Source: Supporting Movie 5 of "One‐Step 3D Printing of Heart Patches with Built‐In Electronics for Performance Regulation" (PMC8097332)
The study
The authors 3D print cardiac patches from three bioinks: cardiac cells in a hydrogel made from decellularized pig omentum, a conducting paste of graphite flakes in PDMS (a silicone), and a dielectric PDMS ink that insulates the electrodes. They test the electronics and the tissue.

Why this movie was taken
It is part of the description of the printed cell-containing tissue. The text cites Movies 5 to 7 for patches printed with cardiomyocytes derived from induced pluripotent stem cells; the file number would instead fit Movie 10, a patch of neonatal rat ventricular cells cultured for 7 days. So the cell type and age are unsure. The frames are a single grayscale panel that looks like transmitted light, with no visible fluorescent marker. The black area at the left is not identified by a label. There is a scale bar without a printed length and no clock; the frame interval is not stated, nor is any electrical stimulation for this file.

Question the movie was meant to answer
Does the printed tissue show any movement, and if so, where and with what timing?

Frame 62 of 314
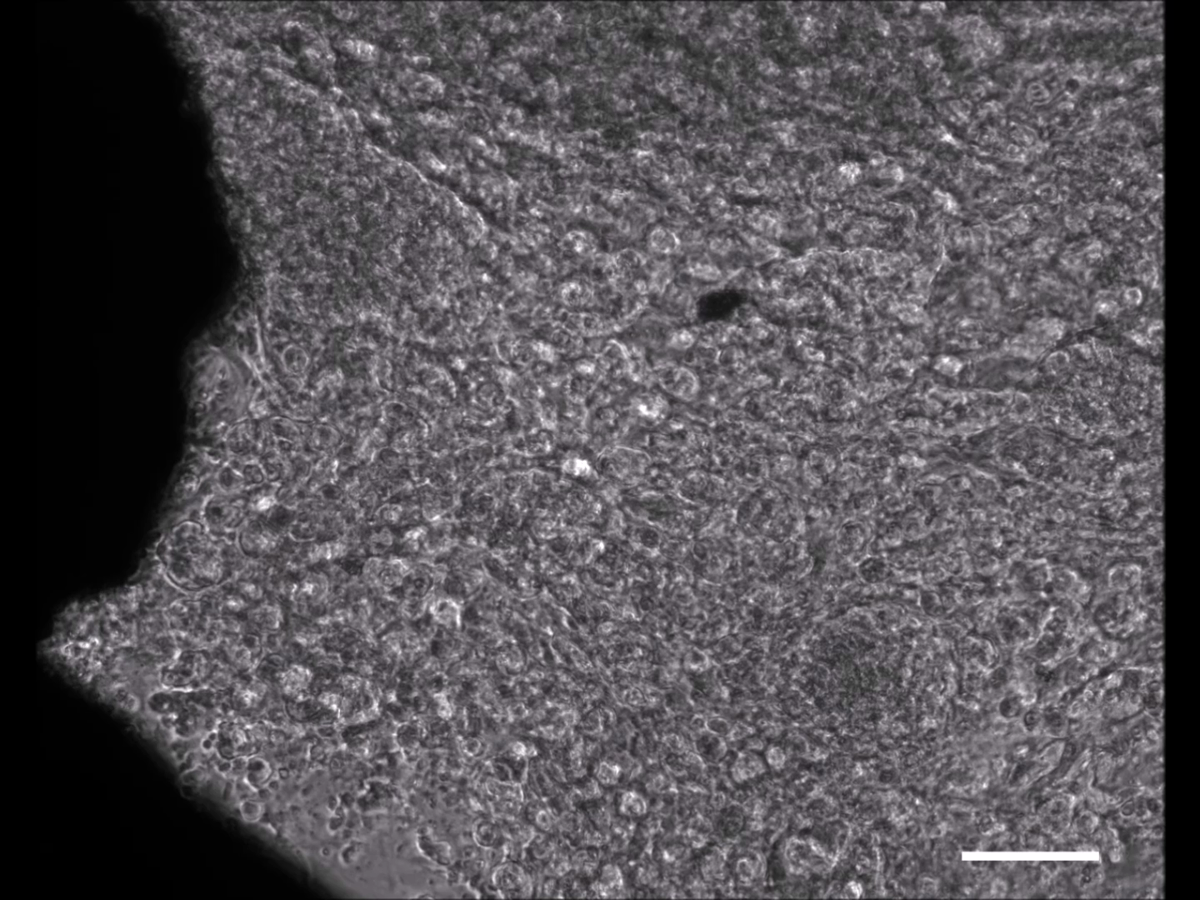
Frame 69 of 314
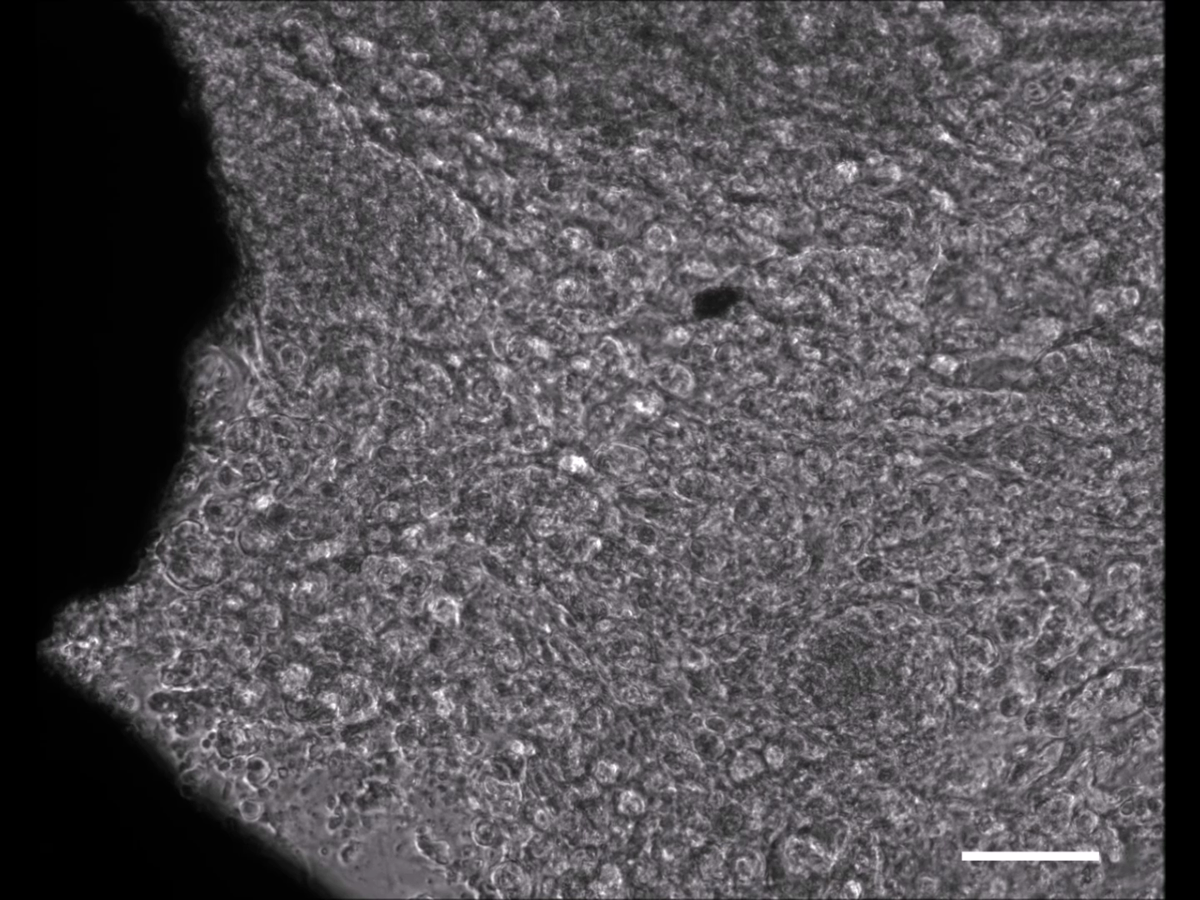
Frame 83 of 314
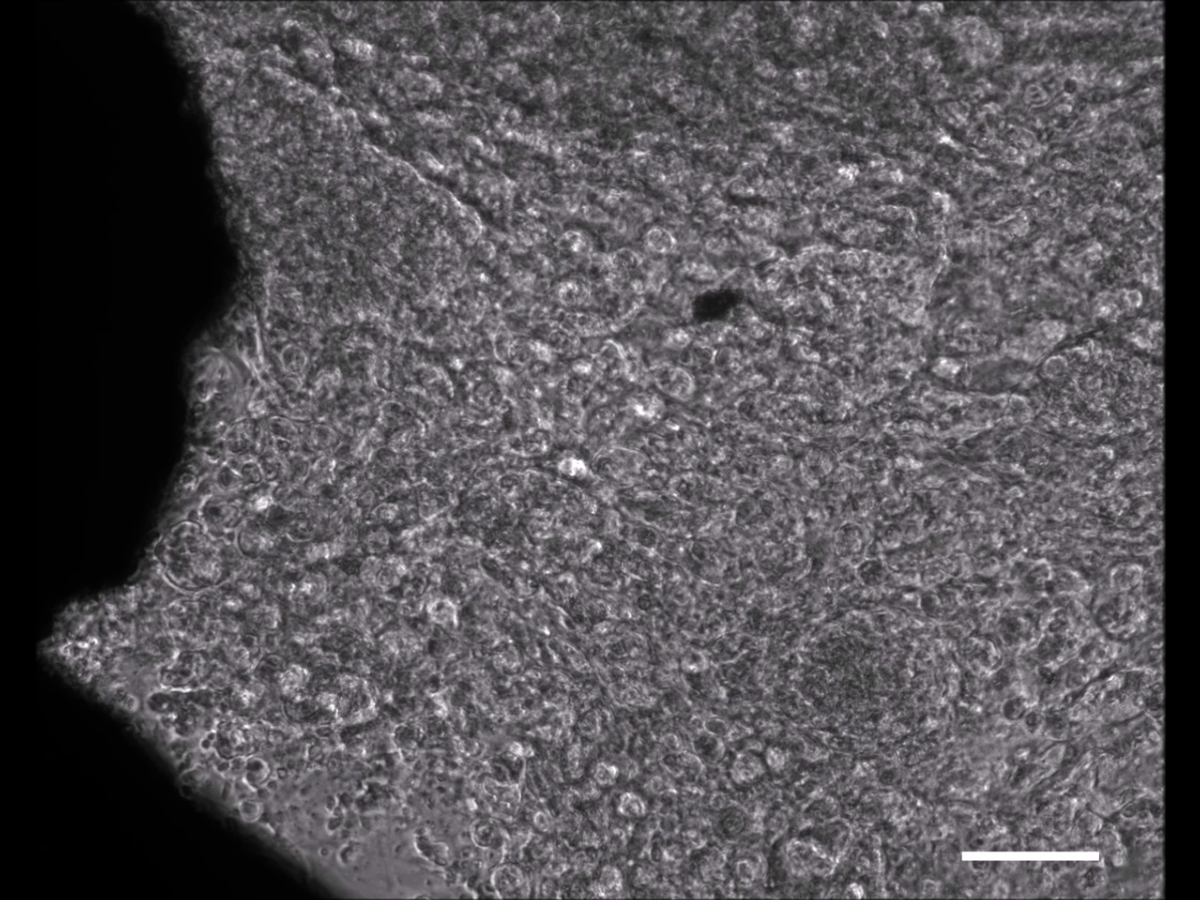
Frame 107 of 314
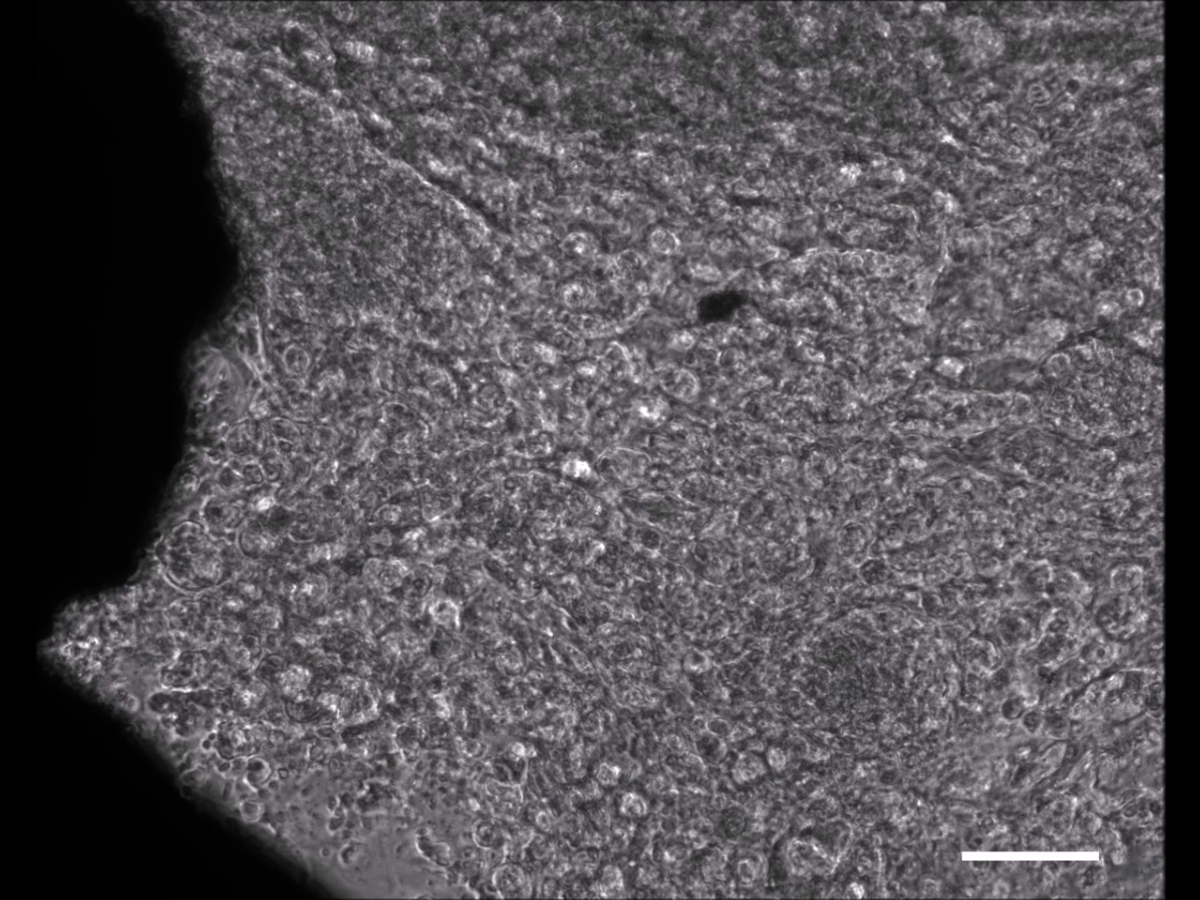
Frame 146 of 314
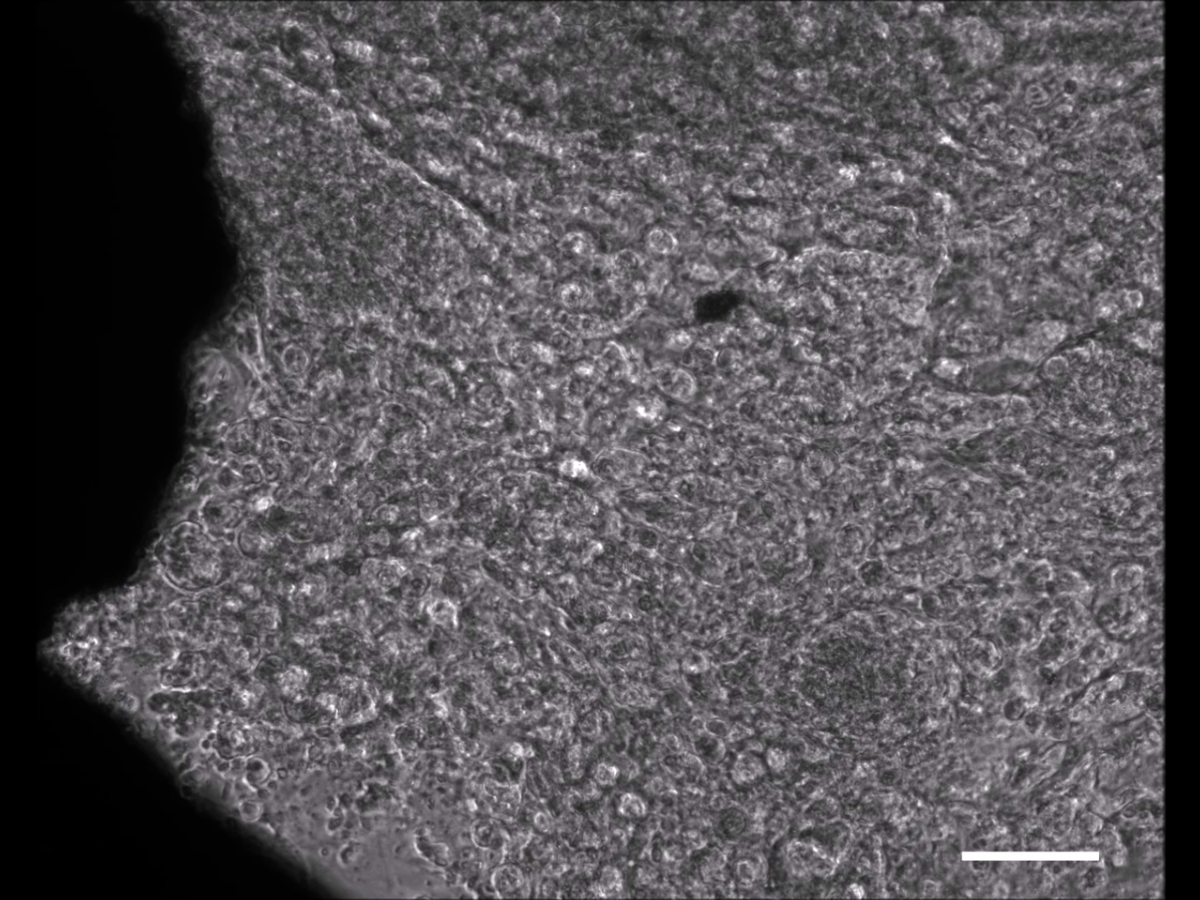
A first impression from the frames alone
One region of the printed tissue contracts on every second beat of its neighbour. Seen: the tissue beyond the opaque body shrinks in every beat, while the wedge shrinks only in the second, fourth and sixth. In the third and fifth complete beats it is passively stretched, and it shows no contraction by frame 313 of the seventh. Known: two-to-one responses arise in cardiac tissue when cells recover too slowly or are weakly coupled. Inference: the patch is mechanically continuous, but its two contractile groups are only partly coupled. A rate averaged over the whole field would hide this. The caption-level description does not mention it.

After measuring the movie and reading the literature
Printed heart patch region skips every second beat
In one film of a 3D-printed patch described as human stem-cell-derived heart muscle, a zone at the left edge contracted in only three of six beats of muscle about 0.4 mm away, strictly every other one, and was stretched passively in the beats it skipped; why it skips was not tested.

The cause could not be tested: this film carries no voltage or calcium signal and no change of pacing. What follows is one field of one film.

The supplement describes the film as a spontaneously contracting patch of iPSC-derived cardiomyocytes, scale bar 100 um. The black area is probably the graphite electrode (inference from Fig. S7a).

I tracked the tissue through all 314 frames. Muscle right of the opaque speck shortens about 4-4.6% in six of six beats, roughly every 50 frames. The wedge beside the black area shortens in three of the six, by 4.2%, at frames 76, 176 and 276. In the other three it is stretched by 1.2-1.6%. No wedge grid point shortens by more than 0.5% at the skipped peaks, against over 90% at the others. A point pair tracked by template matching agrees. A second wedge pair, on another axis, does not shorten and tracks poorly, so the contraction is directional and its size approximate. The film is not a repeated clip. The first reader's observation holds, although the zone is larger and reaches the top edge.

When the wedge responds, it does so 8-9 frames after the right focus, three times out of three. In real time, which is inferred, that is about 0.3 s over 0.4 mm, slow for heart muscle.

Two sister calcium films show that such patches can miss whole activations. In Movie 7 the centre follows its right neighbour in two of three activations and misses the third. But at the next event the order reverses and a lower area with its own rhythm fires first. Movie 6 also has areas out of step. Neither shows strict 2:1. In neonatal Movie 10 the contracting band beats 13 of 13 times, a loose control because cells differ.

Partial electrical coupling is therefore likely (87%). A 2:1 block is the best specific reading (55%), but a slow local pacemaker locked at half rate is a serious rival (32%). The reader's 'two partly coupled groups' is supported; slow recovery against weak coupling is not resolved.

The paper plots three unsynchronised calcium traces in Fig. S7c, without comment in the passages I read, and I found no rhythm analysis of Movie 5. The nearest paper opened, PMC12900431, shows N:M entrainment of human stem-cell heart muscle under imposed stimulation. What is left as new is one spontaneous example in a printed patch. Its use is a caution: 'spontaneous contractions' of a patch can hide a region that works half the time.

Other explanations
1. The left domain is its own slow pacemaker, locked 1:2 to the right domain. For: competing regional rhythms and reversed firing order in Movie 7. Against, weakly: wedge intervals of 101 and 100 frames are twice the neighbour's and the lag is constant in 3 of 3, but locking could give both. Not excluded. 32%.

2. Stretch by the right domain triggers the left. For: stretch precedes shortening in 3 of 3. Against: greater stretch in 3 of 3 skipped beats gives no response, though the tissue could be refractory then. 6%.

3. Contraction or calcium alternans with activation on every beat. Against: no residual shortening in the skipped beats; sister movies show missing calcium events. Not tested directly. 5%.

4. Defocus, drift, loop or encoding. Against: a second tracker agrees on the main pairs, sharpness is nearly stable, frames are not repeated, and the right focus in the same frames beats every time. The lower wedge correlation when contracted limits the amplitude, not the alternation. 1%.

5. Passive pulling by neighbours. Against: displacement converges on the wedge and mid tissue stretches by about 1% only in responding beats. 1%.

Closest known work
NEAREST OPENED: PMC12900431 (passages read). Same: human iPSC-cardiomyocyte tissue responds to periodic stimuli in N:M patterns; 2:1 locking between pacemakers appears in its patient-based model. Differs: imposed optogenetic stimulation of spheroids, no printed patch, no strain map; published after the source. LEFT AS NEW: one example of a spontaneous half-rate domain in an unpaced printed patch, with passive stretch on its skipped beats.

PMC8097332 (source, opened): asynchronous calcium traces in Fig. S7c; no 2:1 pattern described in the passages read.

PMC5644204 (opened): word search for 2:1, conduction block and Wenckebach found nothing; only a rat/human co-culture arrhythmia substrate by its abstract.

PMC6610482 (abstract opening only, not opened): geometry and cell mixture impair conduction in an hiPSC platform.

PMC4935945 (abstract opening only, not opened): heterogeneity and dynamical Wenckebach block.

Established knowledge: 2:1 and Wenckebach responses between poorly coupled cardiac regions are classical.

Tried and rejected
Loop or splice of a two-beat clip. Defocus or brightness artefact. Strain beside the black area is tracking noise and was ignored. In Movie 10, clusters with drift or opposite sign were not read as dropout. Small mixed clusters of Movie 7 in a check were replaced by fixed boxes. Movie 9 (handling) was not opened. The literature searches found no direct report of a half-rate region in a printed patch, which is weak evidence of absence. No tool calls remain for further tests.

